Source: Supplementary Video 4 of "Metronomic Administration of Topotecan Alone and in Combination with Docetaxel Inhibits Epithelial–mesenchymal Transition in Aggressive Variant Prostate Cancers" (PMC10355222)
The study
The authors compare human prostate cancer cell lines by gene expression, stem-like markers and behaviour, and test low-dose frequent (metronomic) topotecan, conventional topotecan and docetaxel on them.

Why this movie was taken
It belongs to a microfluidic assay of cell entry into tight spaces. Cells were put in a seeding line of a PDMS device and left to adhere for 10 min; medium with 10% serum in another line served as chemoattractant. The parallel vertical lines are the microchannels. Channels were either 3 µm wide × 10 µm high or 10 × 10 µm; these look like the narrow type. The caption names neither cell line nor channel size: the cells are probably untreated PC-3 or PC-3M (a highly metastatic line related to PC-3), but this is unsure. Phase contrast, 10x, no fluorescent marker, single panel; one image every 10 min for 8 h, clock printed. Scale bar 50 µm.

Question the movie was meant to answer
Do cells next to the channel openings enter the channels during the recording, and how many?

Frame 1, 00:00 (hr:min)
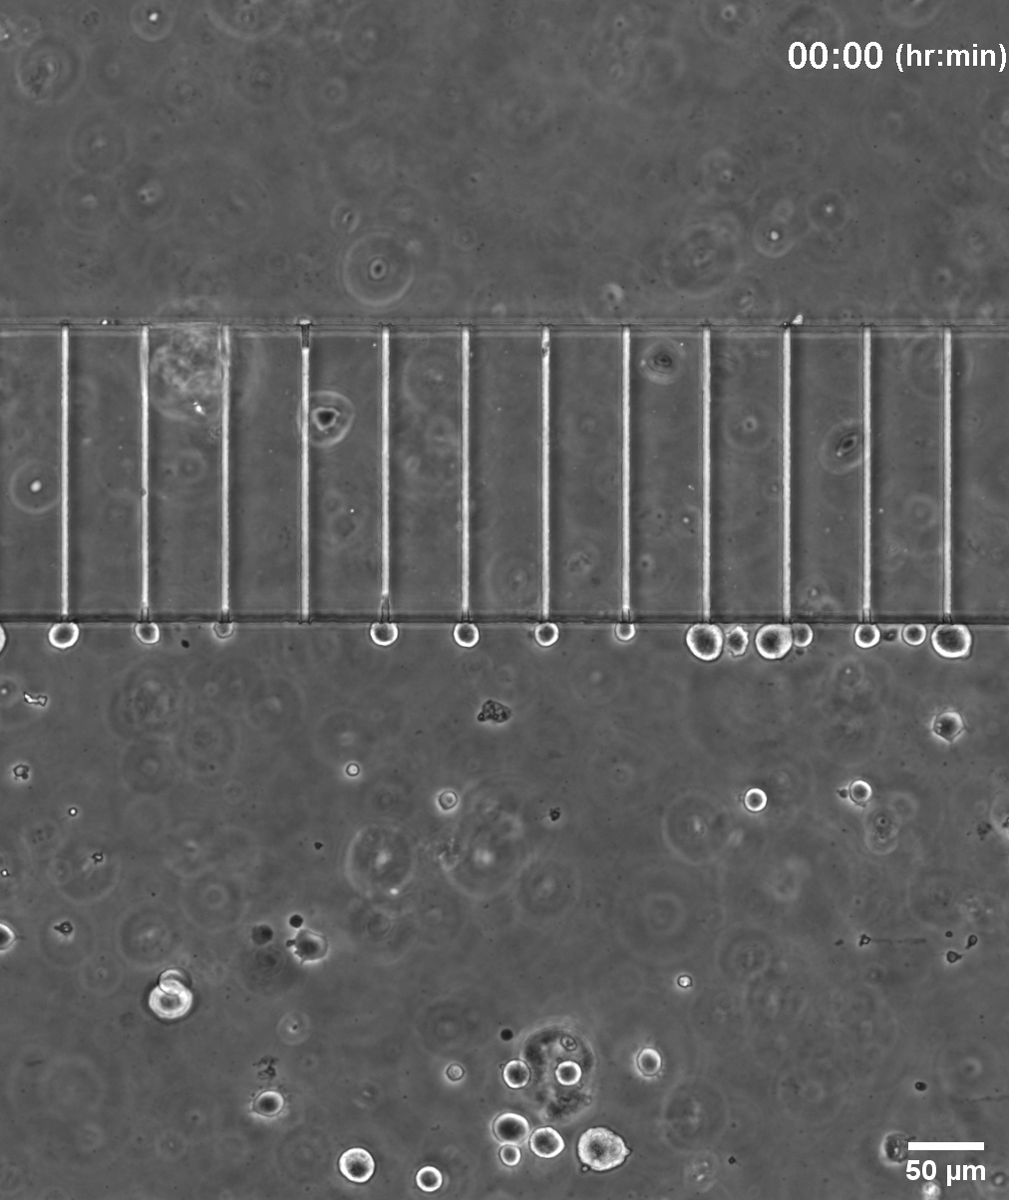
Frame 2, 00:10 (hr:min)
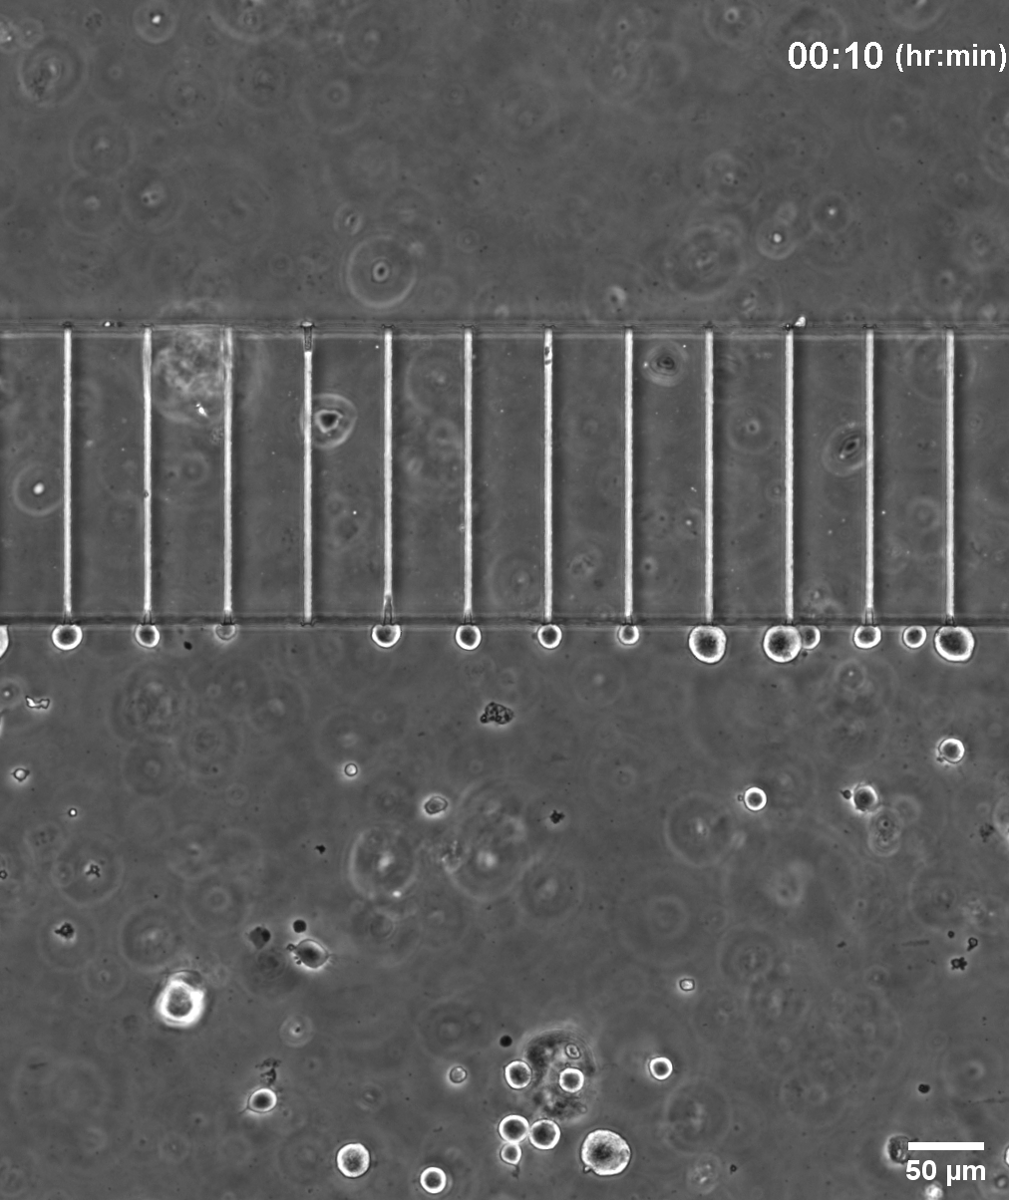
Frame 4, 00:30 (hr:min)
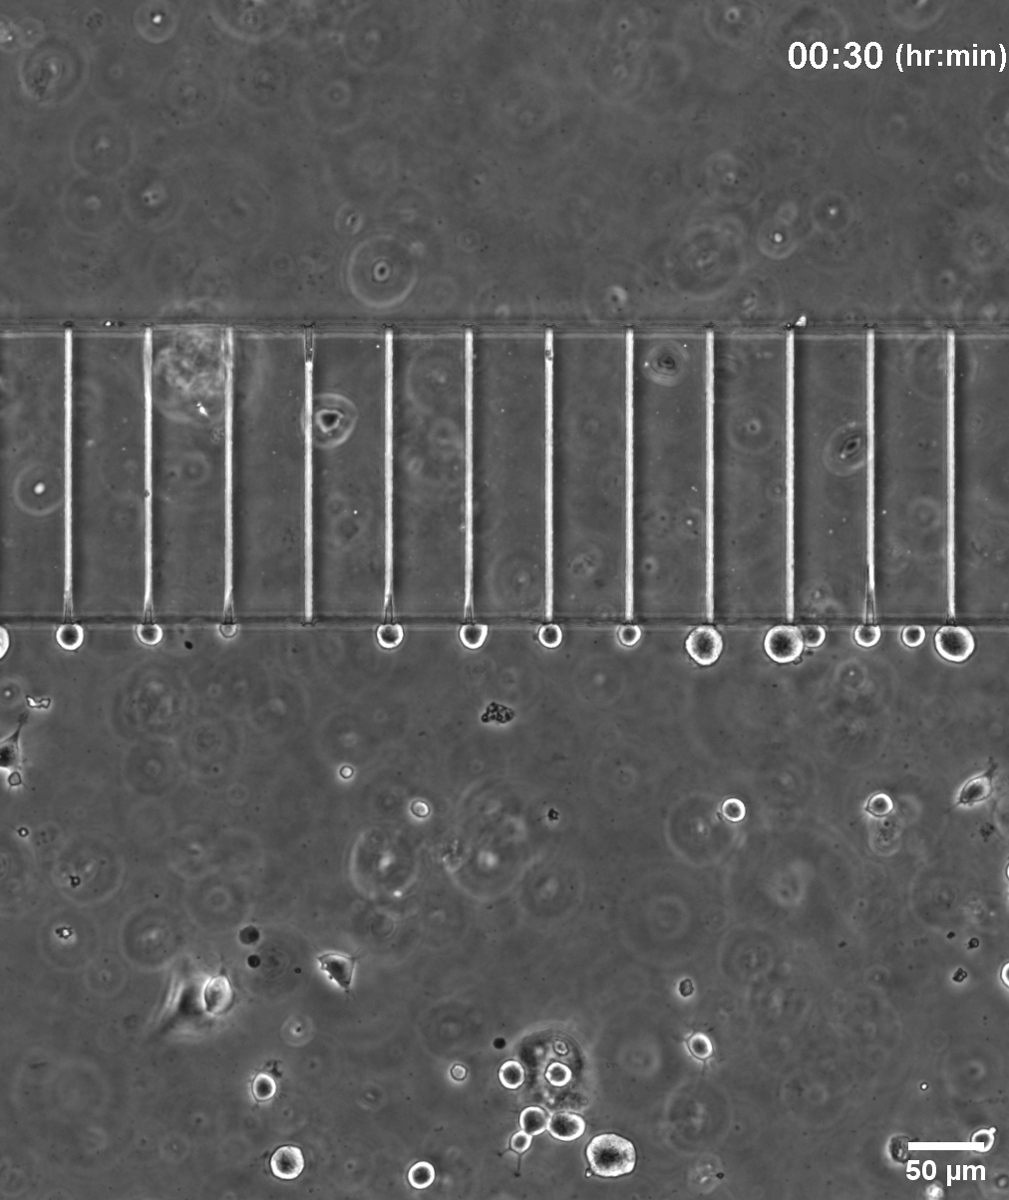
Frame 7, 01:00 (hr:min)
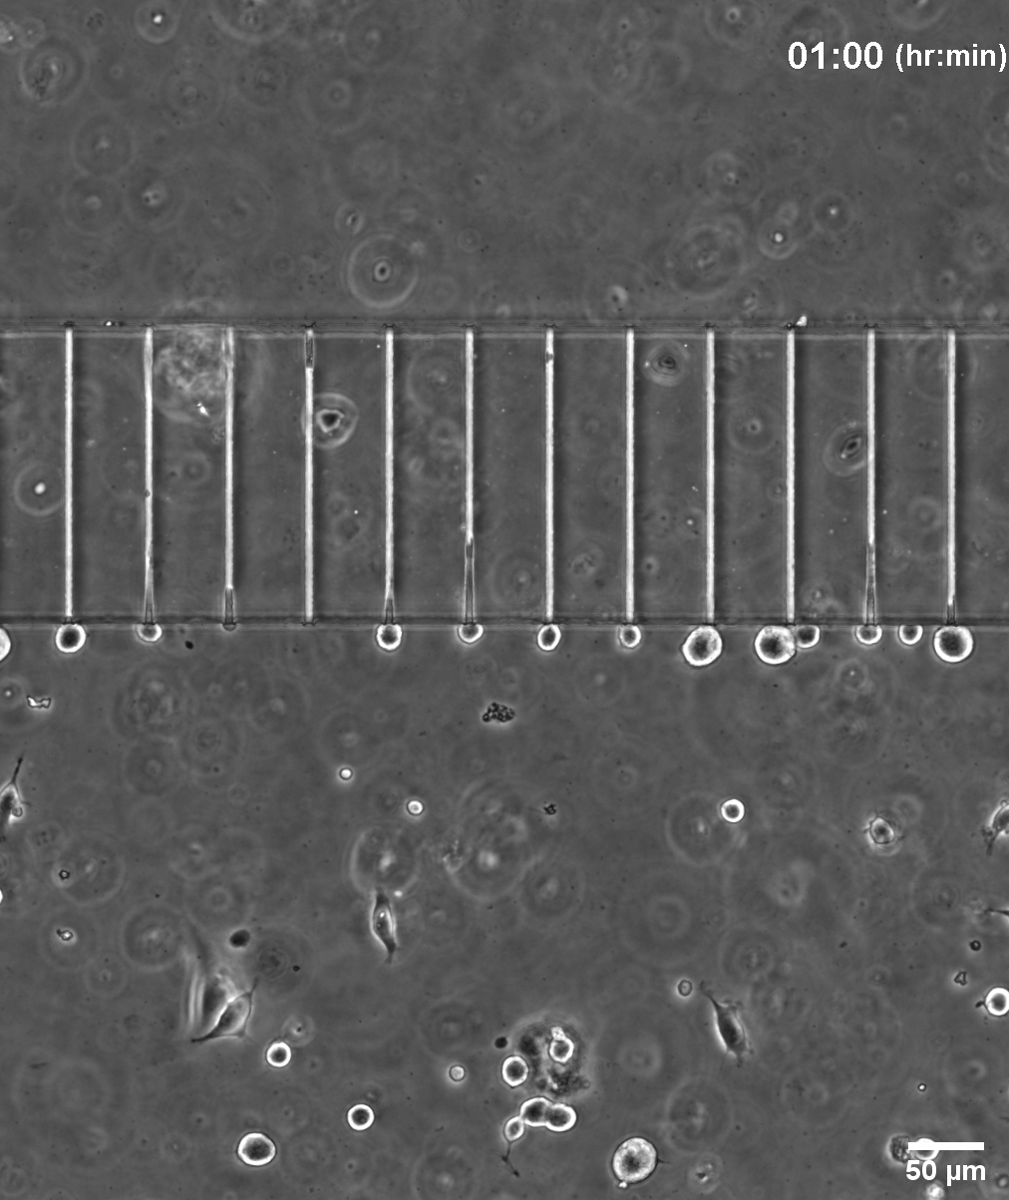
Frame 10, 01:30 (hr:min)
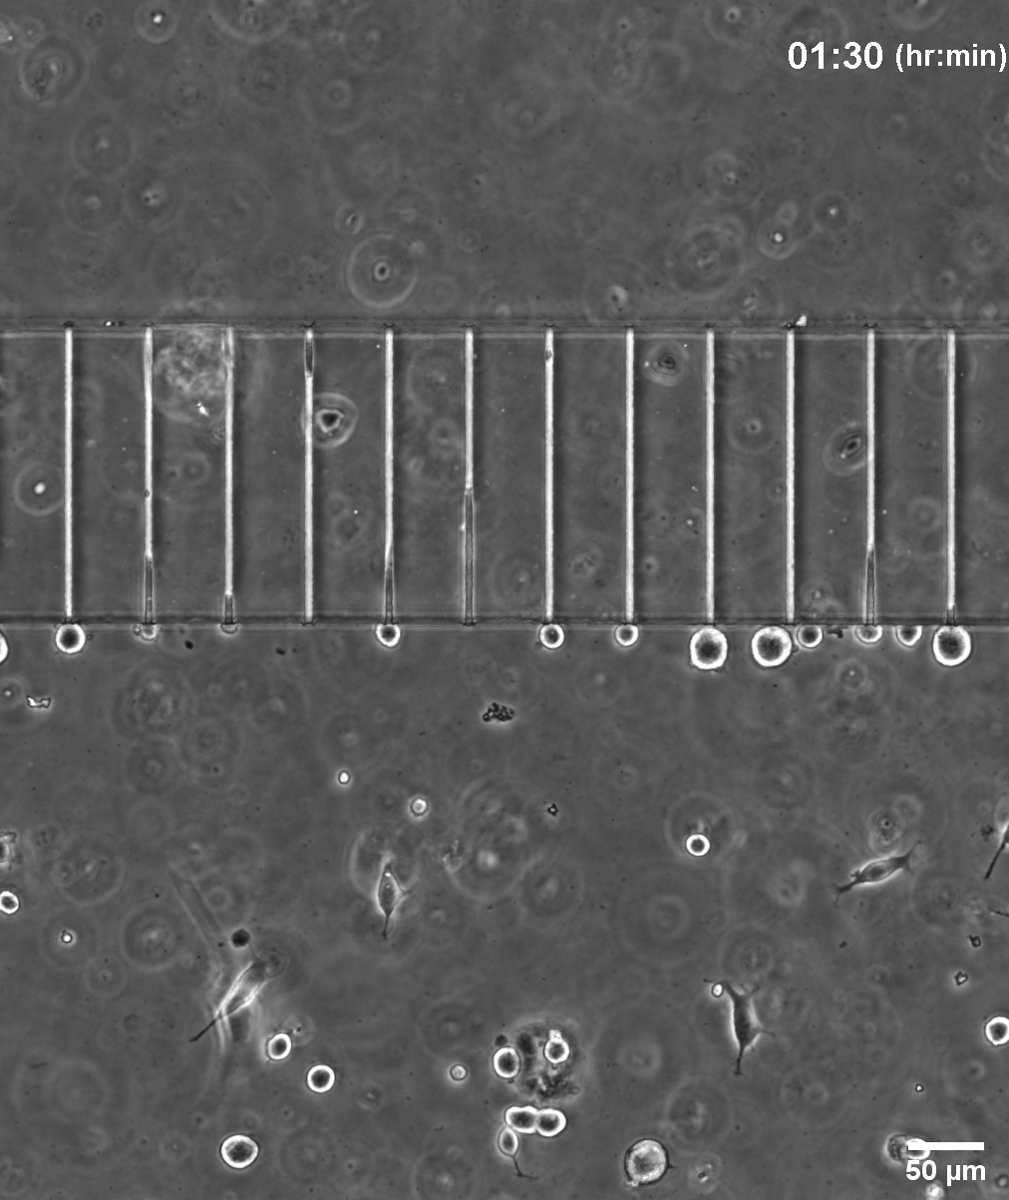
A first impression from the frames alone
The out-of-focus cells in the notes may be one persistently spread cell on another surface, while its in-focus partner rounds up. Seen: the overlapping pair at 00:00 resolves into an in-focus spindle and a blurred, striped sheet. The spindle rounds up by about 02:10 and stays round. A blurred spread body is present as a streak, a forked streak at 03:10, a compact triangle at 03:50, a striped spindle at 06:00 and a fan at 07:30. It shifts roughly 200 µm sideways, parallel to the wall and not toward the channels. Inference: if this is one track, two cells from nearly the same place and time behaved oppositely on two surfaces. The widespread rounding would then reflect the floor's chemistry or coating rather than the cells' health, and this motile cell would be ignoring the serum side.

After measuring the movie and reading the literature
One blurred crawling cell, not a floor effect
One blurred cell keeps crawling sideways for eight hours, sometimes pulling in and spreading again, while its sharp neighbour rounds up, but in a companion movie blurred cells round up too, so one pair cannot show that the surface decides which cells round.

Two tests that would settle the claim, focal series and matched coatings, cannot be run on these movies. What can be tested is whether there is one track, and whether cells in and out of focus behave oppositely.

After seeding, about five sharp cells are spread by one hour; later most are round. The first reader noticed a blurred cell that seemed to escape while its sharp partner rounded, and proposed that the floor's chemistry, not health, caused the rounding.

The cell is real, one of one in this movie. The bright pair splits within 30-40 min into a sharp spindle and a blurred striped body. The spindle is round by 02:10 and stays so beside the same debris. The blurred body can be followed as streak, fork, triangle, teardrop, faint sheet, striped spindle and fan. The hardest step, 03:30 to 03:40, reads as tail retraction because the fork lies where the triangle appears. It travels about 160 µm sideways by 07:00 and about 70 µm away from the channels. Fringes 5-6 µm apart with unchanged field sharpness show defocus. It is not persistently spread: it is compact around 03:50-04:10 and at 08:00.

The surface rule fails where it can be tested. In Video 1, at least two blurred spread cells round up at frames 14-17, one of them, spread for at least 50 min, in the same 10 min step as a sharp spread cell. In this movie one sharp cell stays spread until about 03:50 and others briefly re-extend near 03:50. Sharp cells flatten again in Videos 1 and 2 and some stay flat in Video 3. Fig. 5E shows sharp spread cells in untreated devices.

Evidence against my reading: after about 05:00 no sharp cell on the open floor here is clearly spread at three sampled times, while the blurred one is; and one blurred cell in Video 1 stays spread from frame 25 to 49. So two blurred cells stay spread and at least two round: a weak bias by surface remains possible. The companion devices may differ in coating or cell line.

The roof of the seeding line is my guess for the second surface. The granular cell's change on contact leaves room for a smaller height difference, but control round cells moved as far as the one there. The cause of the rounding is untested.

The passages read give no coating, line height or focal plane. Cells on both top and bottom of microchannels are already published (PMC9860854). What remains is a careful description of one cell.

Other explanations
1. Floor chemistry causes the rounding, another surface being permissive (about 15%). For: late frames of this movie; 1 long-lived blurred cell in Video 1. Against: about 5 sharp cells spread at 01:00, one until about 03:50; brief re-spreading; at least 2 blurred cells rounding in Video 1; sharp spread cells in the untreated panels of Fig. 5E. An adhesive layer lost with time would still fit.
2. Several blurred cells, not one (about 10%). For: 51 µm jump at frames 22-23, faint sheet at 28-30. Against: fork and triangle coincide; never two bodies seen.
3. Same surface, or only a small height difference (about 20%). For: on contact at frames 43-49 the granular cell changes shape and a sharp round cell on it shifts about 28 µm by eye; patch correlation falls from 0.98 to 0.29, but the fan enters the patch, and control round cells also moved up to 29 µm in that interval. Against: blur persists when the cell is flat and isolated, while flat sharp cells have crisp edges.
4. A more motile cell or state, whatever the surface: untested, could act together with any of the above.
5. Focus drift or display artefact (under 3%).

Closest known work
Nearest, opened: PMC9860854 (passages; figures read as legends only). Gelatin, PDMS and glass microdevices; cells attach to the top and bottom of one microchannel, fibronectin differs between surfaces, and cells detach from PDMS walls over long culture. Same: cells on two surfaces of one device, coating-dependent retention. Different: endothelial cells and fibroblasts, days not hours, no tracked pair. What is left as new: only that one prostate cancer cell off the focal plane was followed for 8 h, a description of a single cell.
Not opened, abstracts only: PMC4039230 (prostate cancer cells switching between movement modes); PMC12841494 (coated surface raises adhesion and migration of PC3); PMC7699314 (seeding on hydrophobic PDMS).

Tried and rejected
First automatic tracking locked on to the granular cell. The second, with moving limits, worked but includes neighbours, and its frame 1 mask is invalid. Height from fringe spacing: rejected as too uncertain. Automatic round-cell counts undercount heavily; tracking of the round cell on the granular cell failed. Contact test not decisive: 2 of 9 control round cells moved 17 and 29 µm in frames 43-49 without that contact. Searches for the device's original paper did not find it. Not run: matched spread fractions per plane, since blurred cells are too few; z-stacks and coatings do not exist here.

